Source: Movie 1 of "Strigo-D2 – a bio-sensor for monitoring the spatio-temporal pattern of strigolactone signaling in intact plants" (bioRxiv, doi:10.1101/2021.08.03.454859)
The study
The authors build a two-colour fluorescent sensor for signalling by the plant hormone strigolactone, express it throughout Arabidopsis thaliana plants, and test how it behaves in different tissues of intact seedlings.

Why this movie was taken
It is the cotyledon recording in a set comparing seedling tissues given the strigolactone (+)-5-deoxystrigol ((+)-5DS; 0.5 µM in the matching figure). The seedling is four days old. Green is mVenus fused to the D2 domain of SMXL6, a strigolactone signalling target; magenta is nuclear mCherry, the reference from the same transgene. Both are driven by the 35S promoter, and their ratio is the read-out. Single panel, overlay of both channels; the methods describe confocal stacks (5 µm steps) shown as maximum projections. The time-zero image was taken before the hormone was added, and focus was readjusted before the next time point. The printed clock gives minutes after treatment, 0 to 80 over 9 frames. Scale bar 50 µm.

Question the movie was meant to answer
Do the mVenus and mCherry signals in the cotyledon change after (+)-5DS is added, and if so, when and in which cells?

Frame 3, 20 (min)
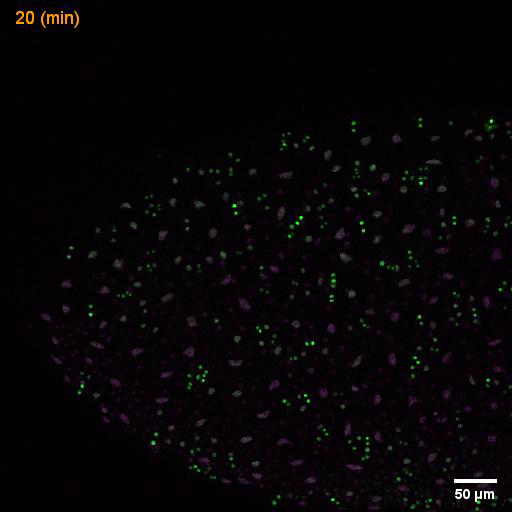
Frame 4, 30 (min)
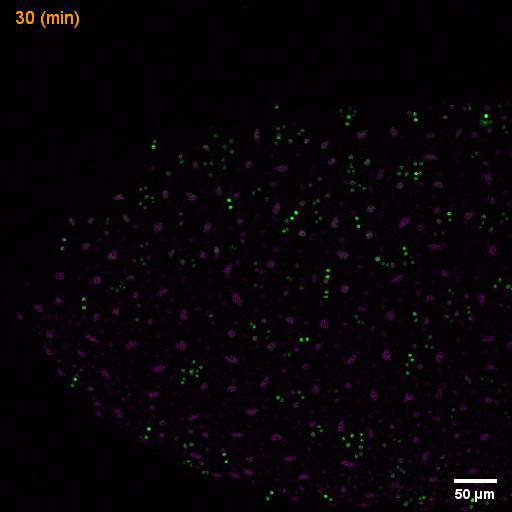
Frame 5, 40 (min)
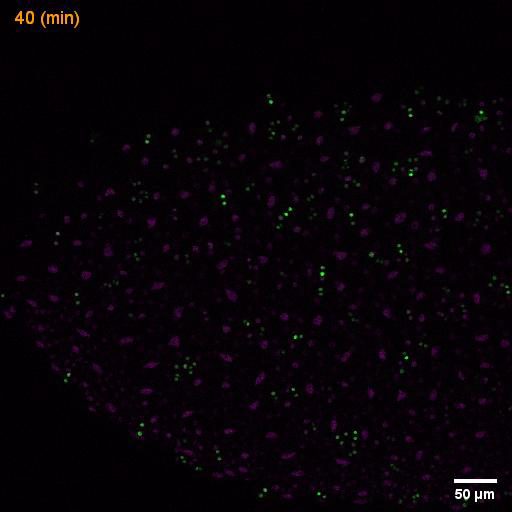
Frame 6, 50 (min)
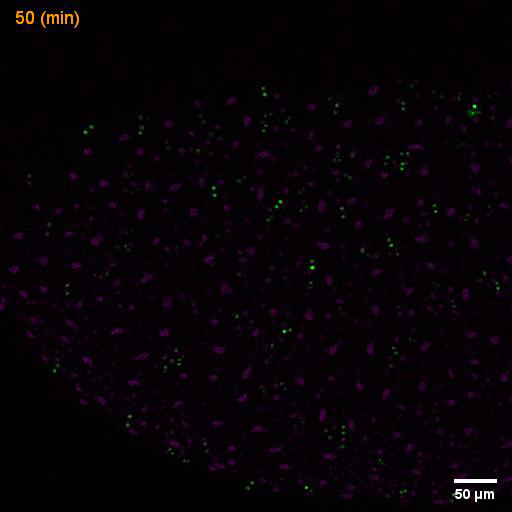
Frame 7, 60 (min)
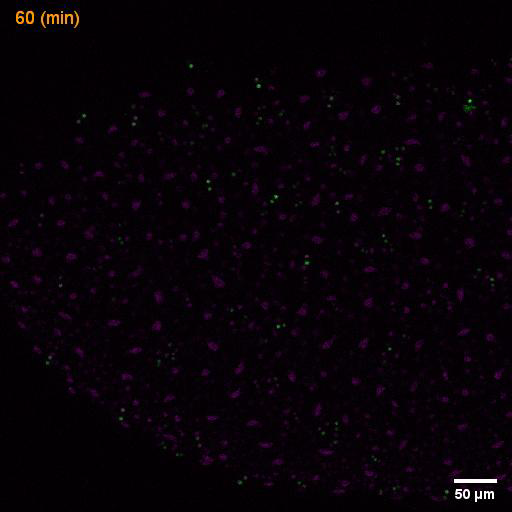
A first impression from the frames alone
Small-nucleus epidermal cells degrade the strigolactone sensor later and more slowly than adjacent pavement cells. Seen: after 10 minutes, pavement nuclei kept about 61, 25 and 17% of their mVenus at 20, 30 and 40 min, whereas small nuclei kept about 85, 76 and 53%; half-loss falls near 23 and 40 min. The fraction lost differs even beside pavement nuclei of similar brightness, so neither a larger starting pool nor uniform bleaching is enough. Inference: less D14 or MAX2, slower hormone entry (thick guard-cell walls, symplastic isolation of mature guard cells), or higher synthesis in these cells. The background does not predict a cell-type order within one epidermis.

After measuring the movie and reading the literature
Guard cells lose strigolactone sensor later than neighbours
After strigolactone is added to a cotyledon, small paired nuclei (probably guard cells and their relatives) reach half-loss of the green sensor about 12 minutes later than large pavement-cell nuclei in this movie, a cell-type difference the source paper already plots and discusses.

What could not be tested comes first. There is no mock, d14 or max2 cotyledon movie, no cotyledon dose series and no stomatal marker, so hormone dependence in these cells and the cause of the delay are inferred.

Strigolactone makes cells destroy the SMXL6-D2-mVenus sensor while mCherry remains. The reader saw that small paired nuclei stay green after pavement nuclei turn magenta. In Movie 1 that is right. At 30 min the surrounding small nuclei had kept more mVenus than the pavement nucleus in 57 of 59 cases. Small nuclei kept 65% and large ones 22%; half-loss came 11.8 min later (CI 8.1-14.0). The order holds in pairs matched for starting mVenus (52 of 60) and mCherry (55 of 61). Clipping is negligible and pavement mCherry stays at 76%, so bleaching and drift do not produce it. These are nuclei of one field. Small nuclei lose mCherry too, down to 34%, so their late ratios are poor, but focus loss would make them fade earlier. They resemble the guard cells marked in Fig 4B; the movie itself cannot name them.

Movie 6 repeats the order (42 of 46; 9.1 min), but weakly once clipped nuclei are excluded: 20 of 36, and 2.7 min (CI 0.8-4.6). Matching for starting ratio there leaves no clear difference (8 of 13). Dropping clipped nuclei also selects dim cells, and this concerns the decoded movie rather than the authors' raw data.

The reader's claim that a larger starting pool is not enough is therefore supported in Movie 1 and unsupported in Movie 6. Lower signalling capacity is my leading cause, at 0.45; slower entry and higher synthesis stay open. The authors propose low MAX2, because guard cells show D14 but no MAX2 reporter. I see no clear MAX2 signal in pavement cells in Fig S6 either, though these respond fast, so reporter absence does not settle it.

The cell-type order is not new. The abstract, Results, Fig 6C-D and Movie 6 report it, as does the published version. Fig 5A pools the cotyledon nuclei and hides it. What this movie adds is a clipping-free measurement of a reported effect. Two extensions failed: sisters were no closer than other small nuclei in Movie 1 (32 of 63), and pair spacing gave no consistent maturation gradient. The finding is real and already in its source.

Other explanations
1) Slower hormone entry (walls, cuticle, symplastic isolation), 0.25: fits a later onset; untested, as the dose series is root only (Fig 7). 2) Higher synthesis or starting pool in small nuclei, 0.25: half-loss rises with starting ratio (rho 0.35 in Movie 1, 0.60 in Movie 6), and Movie 6 ratio-matched nuclei do not differ (8 of 13). Against: Movie 1 ratio-matched pairs do differ (36 of 41), though that ratio is compromised by colour mixing. 3) Saturation as the sole cause, under 0.05: none in Movie 1; in Movie 6 62% of small nuclei start clipped, and most of the gap goes when they are dropped. That subset also selects dim small nuclei, so this is a bound, not a correction. 4) Bleaching, focus or drift, under 0.03: pavement nuclei lose mVenus while keeping mCherry, and neighbours differ. 5) Size or depth artefact, under 0.05: small nuclei lose more mCherry than large ones, so poor focus would make them fade sooner, the opposite order. mCherry-matched pairs also differ (55 of 61, Movie 1; 40 of 46, Movie 6).

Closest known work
Nearest: PMC8774841 (published version, passages read). Same order and same low-MAX2 proposal; Movie 6 is titled 'faster response in pavement cells than in guard cells'. What is left as new: only the measurement in Movie 1, which is free of clipping; not a new finding. PMC7047155 (passages read): max2 and d14 mutants have impaired stomatal CO2 and darkness responses and no GR24-induced closure was seen; no sensor kinetics. PMC4338584 (one passage returned): jasmonate degradation sensor, considers receptor distribution in roots; no guard/pavement comparison in what was returned. PMC9073322: seen in search only, not opened.

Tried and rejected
Sister-pair timing: 32 of 63 in Movie 1, not supported. Maturation gradient: some widely spaced pairs in Movie 6 stay green longest by eye, but spacing did not predict persistence (p=0.62, 0.27) and the trend was opposite in Movie 1 (rho -0.41). Local clustering: rho 0.11 ns in Movie 1, 0.36 in Movie 6. Position along the blade: no significant trend at 30 min. Starting mVenus alone: rho 0.01 in Movie 1 but 0.57 in Movie 6, so rejected for Movie 1 only. Hypocotyl: too few small nuclei.

